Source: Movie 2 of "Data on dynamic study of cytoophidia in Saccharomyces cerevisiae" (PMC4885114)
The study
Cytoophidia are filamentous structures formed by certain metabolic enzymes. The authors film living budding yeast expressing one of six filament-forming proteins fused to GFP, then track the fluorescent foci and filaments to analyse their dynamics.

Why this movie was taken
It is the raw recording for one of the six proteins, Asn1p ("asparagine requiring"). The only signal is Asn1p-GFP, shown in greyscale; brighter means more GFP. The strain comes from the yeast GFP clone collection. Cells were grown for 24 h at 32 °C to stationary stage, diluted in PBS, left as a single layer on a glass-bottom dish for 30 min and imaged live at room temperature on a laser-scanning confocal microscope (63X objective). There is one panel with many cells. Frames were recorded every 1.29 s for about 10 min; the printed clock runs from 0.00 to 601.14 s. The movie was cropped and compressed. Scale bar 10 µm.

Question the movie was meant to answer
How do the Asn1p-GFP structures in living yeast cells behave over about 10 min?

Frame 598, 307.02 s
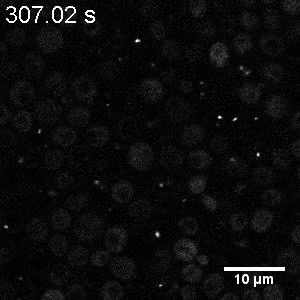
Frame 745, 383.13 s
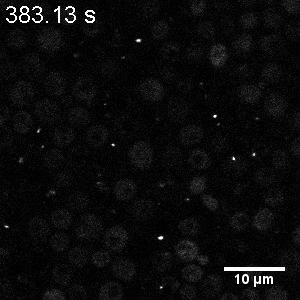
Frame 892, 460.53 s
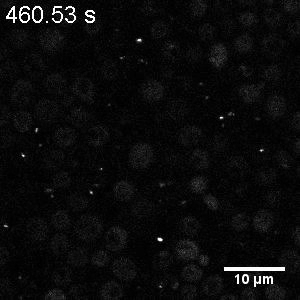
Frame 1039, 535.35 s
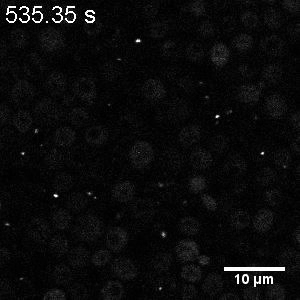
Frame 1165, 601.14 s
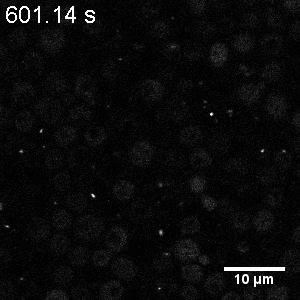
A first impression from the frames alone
Possible live switch of a diffuse cell into an assembled one. Seen (notes): the cell looks diffuse, gains a hazy one-sided patch by about 377 s, a compact spot at 408–418 s and again at 475–480 s, then a bright elongated body from about 557 s to the end. The rest of the cell dims more than its neighbours. It is the only clear case among about 60 diffuse cells. Inference: a faltering course from haze to spot to haze to rod would fit unstable nucleation followed by growth. The vacuole came into view at the same time and in-plane signal later rose, so at least part of the change is depth or tilt.

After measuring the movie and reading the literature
Glowing body appears in a uniform yeast cell
One evenly glowing yeast cell shows a bright enzyme body late in the film, but bodies in three similar cells disappear from the thin imaged slice and come back, so this one more likely moved into view than formed on camera, though a single slice cannot prove either.

Asn1p, asparagine synthetase, is spread through the cytoplasm in some starved yeast and packed into bright bodies in others. The first reader proposed that one cell changed state on camera. The tests that would decide this, a z-stack and a cytosolic reference, cannot be run on this file. What follows is one cell, one movie.

The course is seen. The cell lies right, not left, of the bright top assembly. It is as even as other diffuse cells for 374 s; a one-sided haze comes at about 375 s, spots near 410-420 and 460-480 s, and a bright body from about 560 s, reaching 8.4 times the cell level against at most 1.85 in 18 reference cells. The rod shape is less secure, because of compression.

The dimming is mixed. The cell ends lower than all 18 references, but much of this is a vacuole: its spot falls to half from about 345 s, before the haze. Remaining cytosol is borderline low on the left and near normal below. No reference cell shows so deep a local drop, so the sampled part of this cell, or its vacuole, moved. Apparent radius shrinks in 17 of 18 references, by 5%, ten times the bleaching simulation; this suggests focal change but is gradual and could be real shrinkage.

Four other Asn1p cells mix diffuse cytosol with a body. In three, the body leaves the section and returns after gaps of up to 64, 77 and 155 s. In the fourth it disappears after 394 s and returns only marginally, so it may have dissolved. A diffuse-looking section therefore does not exclude a body, and haze-spot-haze-rod is what a mobile body would give. The paper reports these bodies as mobile.

Against this, none of the four was hidden as long as 374 s, and most bodies in the field sit in dark cytosol, so a hidden body here would be uncommon. I put a moving body at about 62%, assembly at 28% and repeated nucleation at 5%. Cause and mechanism are untested.

In five movies of other proteins no switch was verified, with most automatic hits unviewed. The source paper, both figures and its supplement report only motion. The nearest known result is live, asynchronous Gln1 filament onset in starved yeast, with Ura7 similar; Asn1p bodies appear in 26-36% of cells at one day and 81-96% after 5-7 days. A true switch would add a new enzyme to known biology.

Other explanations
1. Live assembly from the soluble pool (about 28%, inferred). For: 374 s without a lump; lowest final cytosol of 19 cells; body excess 432-484 a.u. against a cytosol deficit of about 540 (my arithmetic); most bodies sit in dark surroundings (typical ring about 4 or less, target 13.5), so a pre-existing body in such a cell is uncommon. Against: 4 mixed cells exist; the deficit includes the vacuole; in-plane total dips to 0.87 and returns to 1.07 of reference, so a single-slice budget is not evidence of conservation. A moving vacuole does not exclude simultaneous assembly.
2. Repeated unstable nucleation (about 5%). For: flicker. Against: cytosol does not recover between appearances, and established bodies flicker too. Not separately testable.
3. Bleaching, compression or display artefact (below 3%). The spot rises against bleaching over many exposures and 0 of 18 reference cells show it.
4. A body of an overlying cell (below 5%). It stays within the outline beside the vacuole; not excluded without z.

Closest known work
NEAREST: PMC4011332 (opened, passages). Gln1-mCherry goes from diffuse to filament in starved single yeast cells in time-lapse, onset averaging 50 min (n=179, SD 43.9), with large cell-to-cell variation. Same: live asynchronous assembly of a metabolic enzyme in buffer. Differs: Gln1, imposed starvation, hours. Left as new if the switch were real: only the enzyme and the roughly 24 h culture.
PMC8641951 (opened, passages): Ura7-GFP foci assemble over about 30 min after starvation, with videos.
PMC6221361 (opened, partly): Asn1 cytoophidia in 36% of cells at 24 h and 81% at 7 days; glucose removal induces them. Population scoring in the parts read.
PMC6342913 (opened, partly): Asn1p-GFP structures in 26% at day 1, 96% at day 5; fixed cells.
PMC4920916 (opened, passages): companion screen and motion analysis.
PMC8022725 (opened, passages): Asn1 overexpression gives multi-dot foci.

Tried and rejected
Signal conservation as proof of assembly: one slice does not conserve signal and the vacuole dominates the loss. 'Bodies exist only in dark cells': suggested by a check, contradicted by 4 mixed cells. Absence of early haze as proof of no body: 3 of 4 mixed cells lose and regain theirs. Cell (234,167) as a clean hidden-then-returned control: dropped, its return is marginal. Bleaching as the cause of apparent shrinkage: simulated, too small. Object at (76,57): real, dark cell. ON/OFF asymmetry across movies: not used, since bleaching and thresholds bias it and most hits were unviewed.

